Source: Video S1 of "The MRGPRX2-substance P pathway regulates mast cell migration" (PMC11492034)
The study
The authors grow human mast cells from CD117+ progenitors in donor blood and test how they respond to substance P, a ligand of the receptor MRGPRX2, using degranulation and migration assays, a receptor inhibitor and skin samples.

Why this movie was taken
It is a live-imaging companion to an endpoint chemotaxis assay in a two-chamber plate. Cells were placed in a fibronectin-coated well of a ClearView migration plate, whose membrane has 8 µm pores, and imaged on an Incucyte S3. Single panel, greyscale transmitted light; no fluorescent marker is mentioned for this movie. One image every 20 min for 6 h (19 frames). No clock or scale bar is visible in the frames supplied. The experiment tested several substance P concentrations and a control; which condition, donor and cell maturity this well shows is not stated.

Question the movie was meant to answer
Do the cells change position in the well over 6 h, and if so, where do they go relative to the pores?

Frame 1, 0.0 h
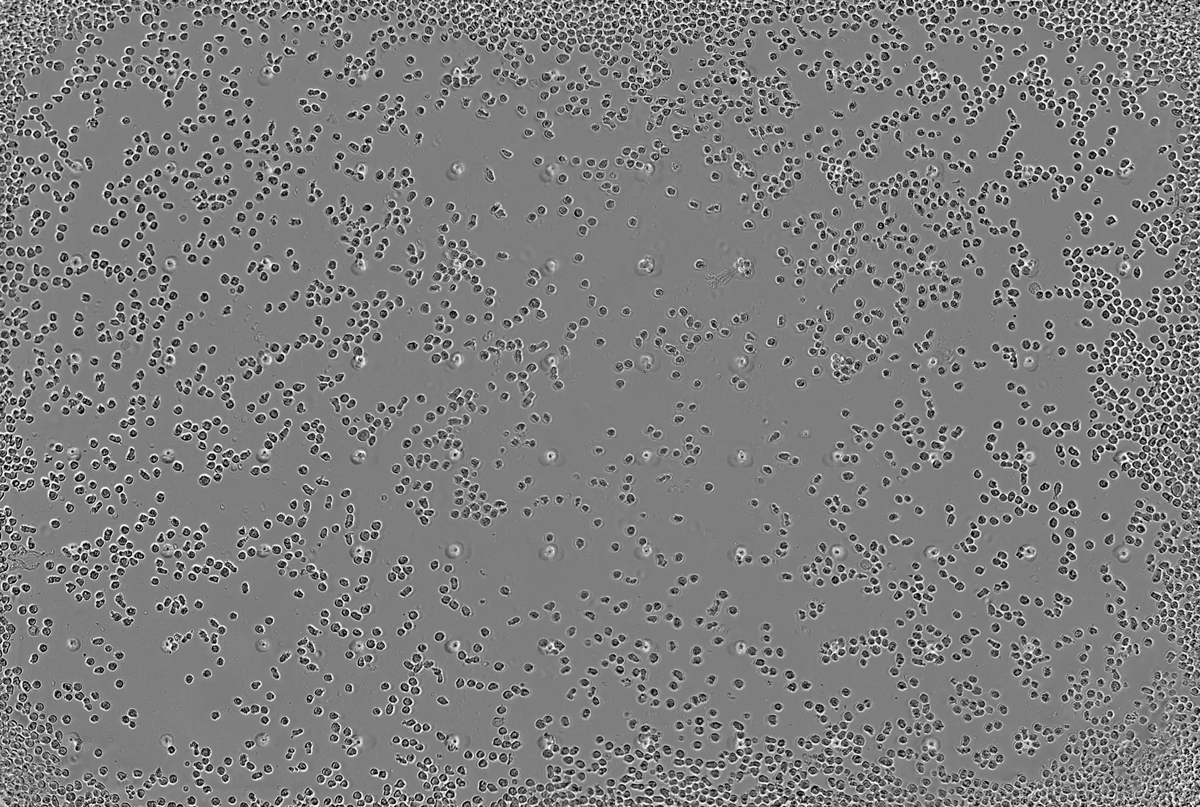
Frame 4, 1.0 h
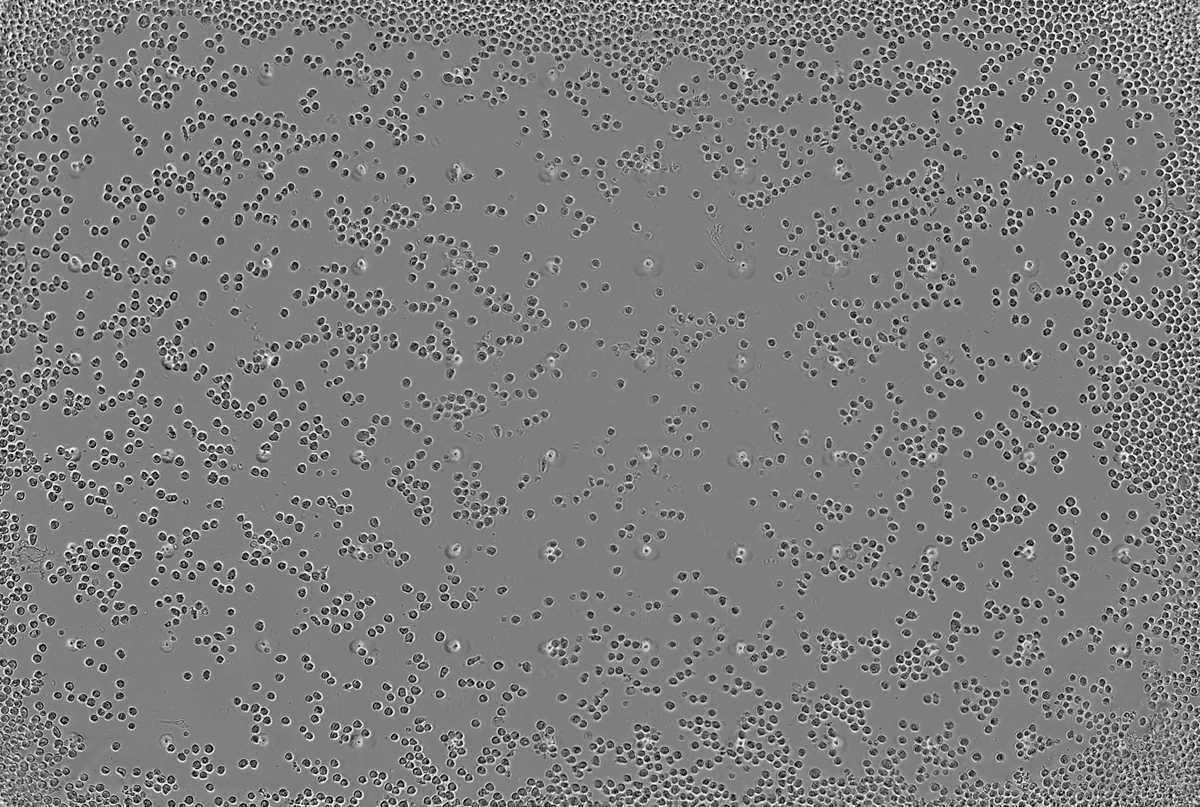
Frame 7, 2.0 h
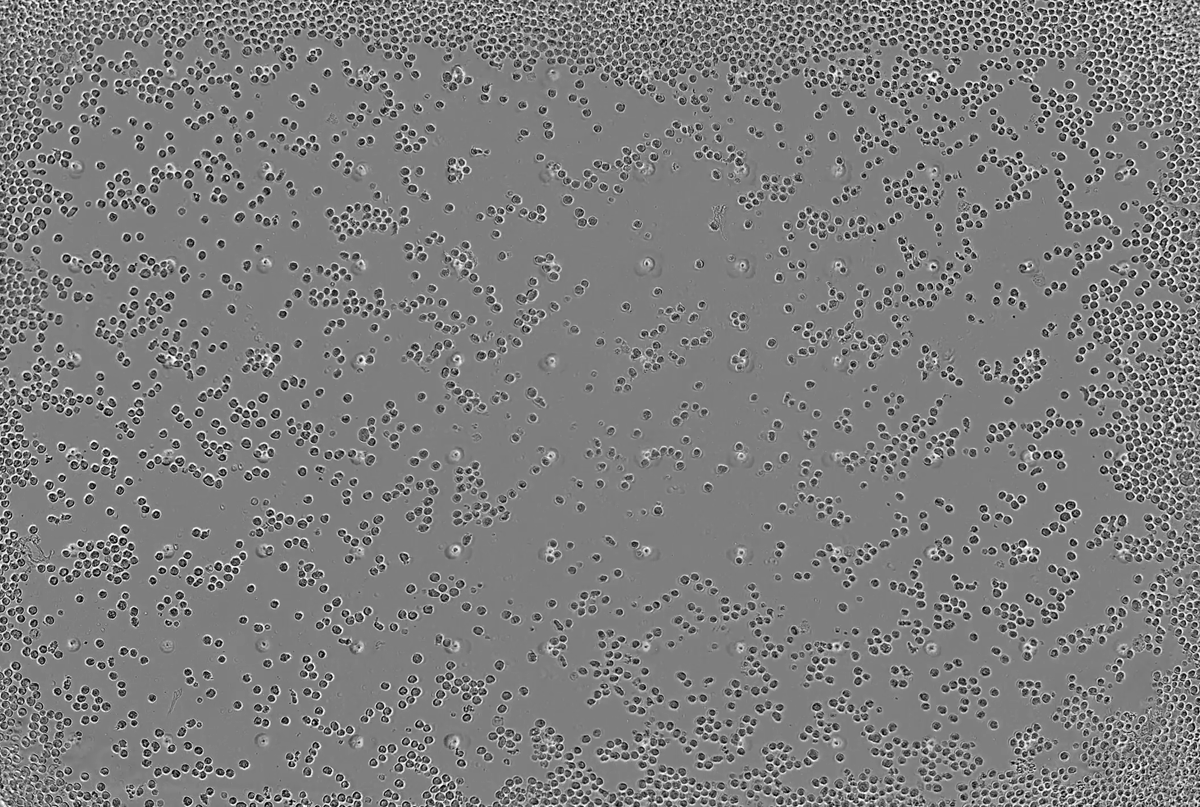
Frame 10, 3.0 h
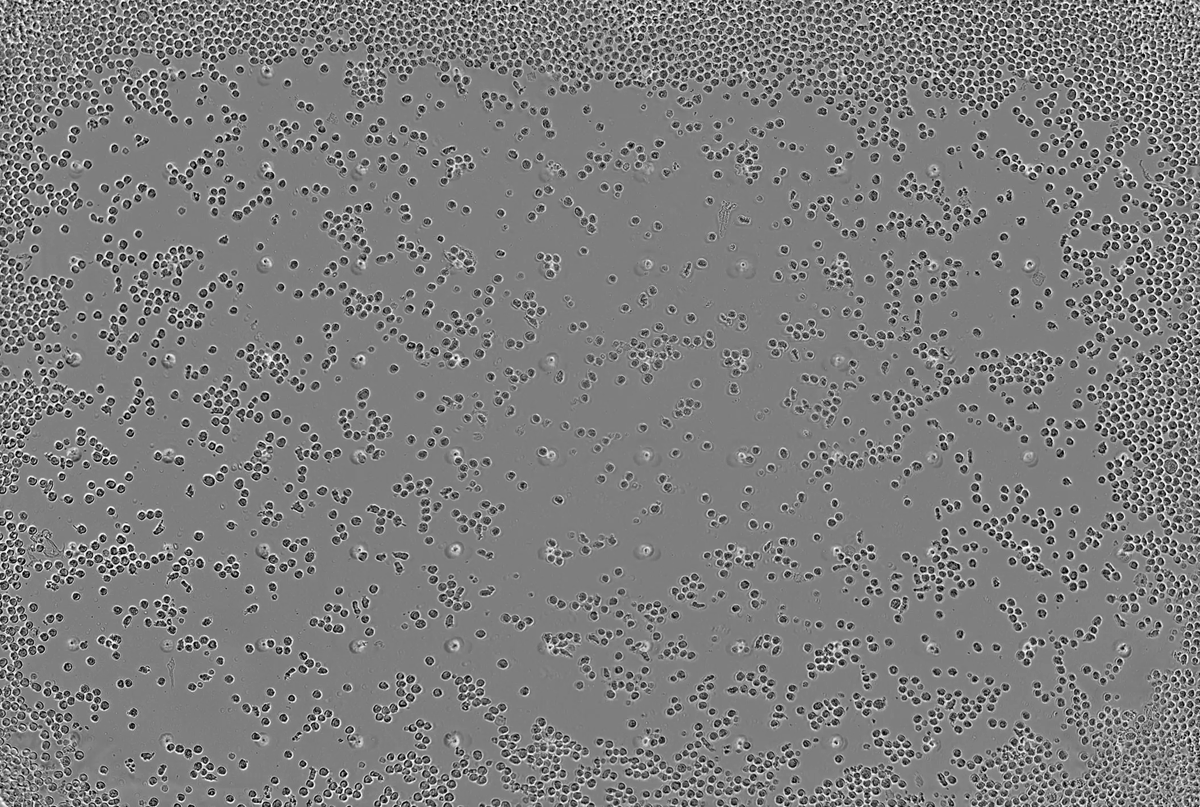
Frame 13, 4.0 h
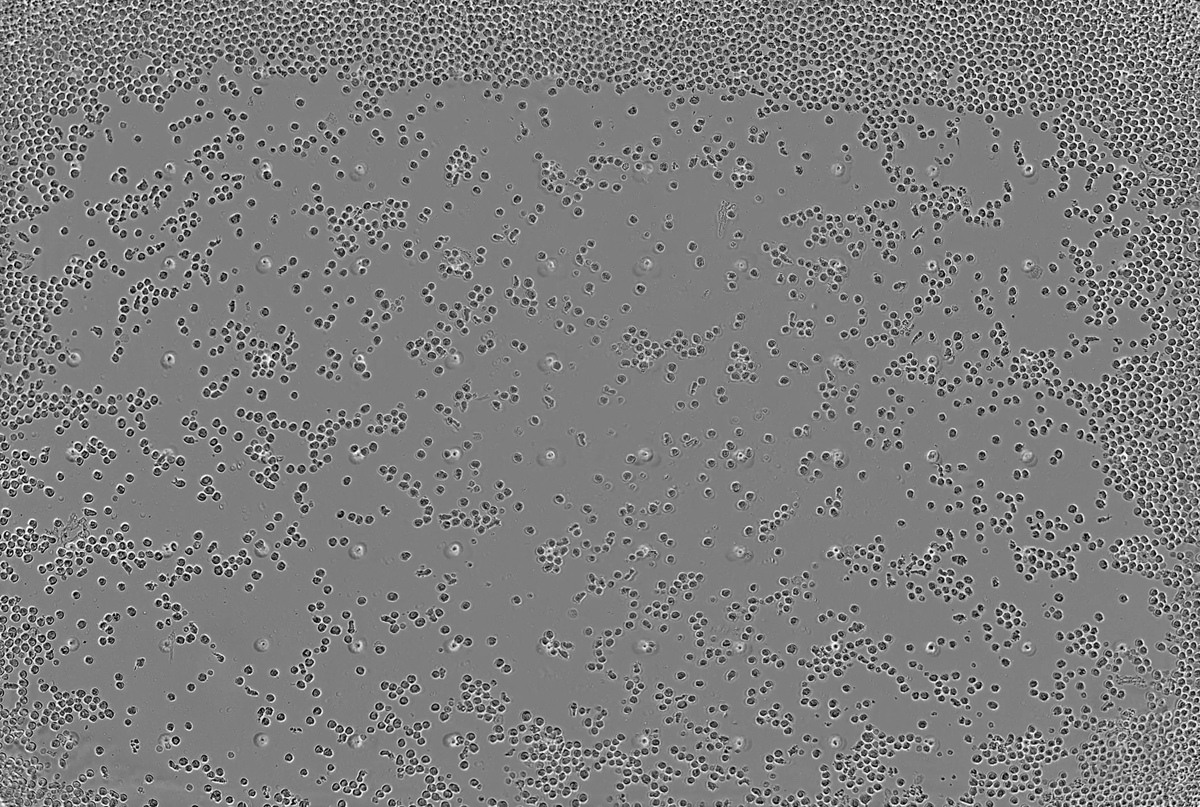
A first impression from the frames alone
Cells lose elongated shape within 20 min, then a minority regains it hours later. Seen: a minority of elongated or irregular cells at 0 h becomes scarce by the next frame, and ragged elongated cells return from about 3 h and become common later as displacements rise. Inference: this two-phase course could be handling and temperature recovery, slow integrin engagement, or a stimulus-driven contraction followed by repolarisation as receptor signalling adapts. The last would be a single-cell response independent of pores and would be missed by an endpoint count. The late elongated cells might also be damaged cells or a different subpopulation.

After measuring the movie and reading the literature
Mast cells round up, then few re-elongate
In the one well filmed, the share of elongated human mast cells falls from 22% (235 of 1,062) to about 7% (70 of 958) over the first 80 minutes, and a weaker, temporary rise to about 11% follows at 3 to 5.5 hours; the cause is untested because no control movie is supplied.

The deciding test is missing: no control, dose or inhibitor movie is supplied, the condition of this well is not stated, and no death dye or mast cell marker was imaged. What follows describes shape in one well; its cause is untested.

Blood-derived cells can switch between a round form and an elongated form. The first reader saw human mast cells lose the elongated form at once and regain it hours later.

The early loss is real. Elongated bodies make up 235 of 1,062 (22%) at 0 h, 149 of 1,033 (14%) at 20 min, 100 of 1,010 (10%) at 40 min and 70 of 958 (7%) at 80 min. Isolated cells, compact objects and a blinded hand score agree, and focus, contrast and drift do not explain it. Only about half of the loss is complete by 20 min, so the title is too fast. Of 160 elongated cells linked to the next frame, 109 became round, against 55 round cells going the other way; this imbalance is gone by frame 3 to 4. Up to a third of such links may be chance, and 75 elongated cells could not be linked.

The late return is weaker. The mean elongated fraction rises from 7.9% (frames 5-8) to 11.0% (frames 13-18), p=0.0095 on frame values, but isolated cells alone give p=0.11. Ragged outlines rise from 3-4% to 12-13%. Elongation is back to 63 of 848 (7.4%) at 6 h. It is a small, temporary rise.

I first read late elongated cells as the more motile ones. That does not hold: the difference in staying near the same place, 25% against 35% at 4 px, shrinks to 65% against 68% at 10 px, so a shifting centroid may explain it. Damaged cells are therefore less firmly excluded.

My preferred explanation, at about 60%, is rounding after plating and handling followed by ordinary intermittent elongation. A substance P contraction with later adaptation would look the same.

The source passages and Figures 3 and S3 give counts, speeds and distances, not shape. In Figure S3A the control count also dips early, and in S3B cells move without substance P. My dark-body count on the open membrane falls rather than rises, although area and method differ.

The nearest paper opened, PMC10232366, links integrin function to elongated rather than round mast cells in mouse. What is left is a description of a two-phase course in one well. Measuring shape in the wells behind Figure S3A would settle its cause.

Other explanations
1. Substance P contraction, then repolarisation with receptor adaptation, about 15%. For: desensitisation by substance P is described (PMC8158387, abstract only). Against: no evidence that this well received substance P. Needs control, dose and inhibitor wells: not available.
2. Slow integrin engagement alone, about 10%. For: fibronectin coat, rising displacement; integrin function and elongated shape go together in mast cells (PMC10232366). Against: does not explain 235 elongated cells at 0 h; late elongation falls back to 7.4% at 6 h. Needs uncoated or integrin-blocked wells: not available.
3. Damaged cells or another subpopulation, about 8%. For: ragged outlines increase; no death dye or marker; the motility argument against it has weakened. Against: linked cells change both ways; dark-body intensity is similar.
4. Artefact of segmentation or crowding, about 7%, mainly for the late part: the isolated-cell rise has p=0.11. The early drop survives isolation, compactness, blur, contrast and blind scoring.

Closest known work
Nearest opened: PMC10232366 (passages). Mouse mast cells are elongated with integrin function and round without talin, and round shapes did not support migration in gel. Same: shape tied to adhesion state in mast cells. Different: genetic loss, gel or tissue, no plating time course. What is left as new: only the description of a two-phase shape course in one well of human mast cells.
PMC7010256 (passages): 10-38% of leukaemia cells polarise spontaneously and move faster than round ones. Same minority polarity; different cell, no loss and return; my data do not show the speed difference.
PMC6521229 (passages): stem cell factor-driven adhesion and migration of LAD2 mast cells on fibronectin; endpoints only.
PMC10094727 (passages): lipid-induced mast cell chemotaxis with cytoskeletal and size changes; other receptors, fixed cells.
PMC11492034 (source, passages): position and speed, not shape.
PMC13617278 (abstract only): blood progenitors on fibronectin mostly round, with varied shapes.

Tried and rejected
Focus or contrast change, stage drift, merged neighbours as cause of the early drop, and a local effect: rejected. Flow stretching at 0 h: unlikely, axis order 0.10 (p=0.09), though 0.13 (p=0.03) in another setting. Higher motility of elongated cells: first accepted, then withdrawn because the gap shrinks to 65 vs 68% at 10 px. Tracing early to late elongated individuals: not possible, since at 3-6 h only about a quarter of isolated cells match within 3 px. Searches for mast cell shape under substance P, plating transients and ClearView shape assays found no equivalent.

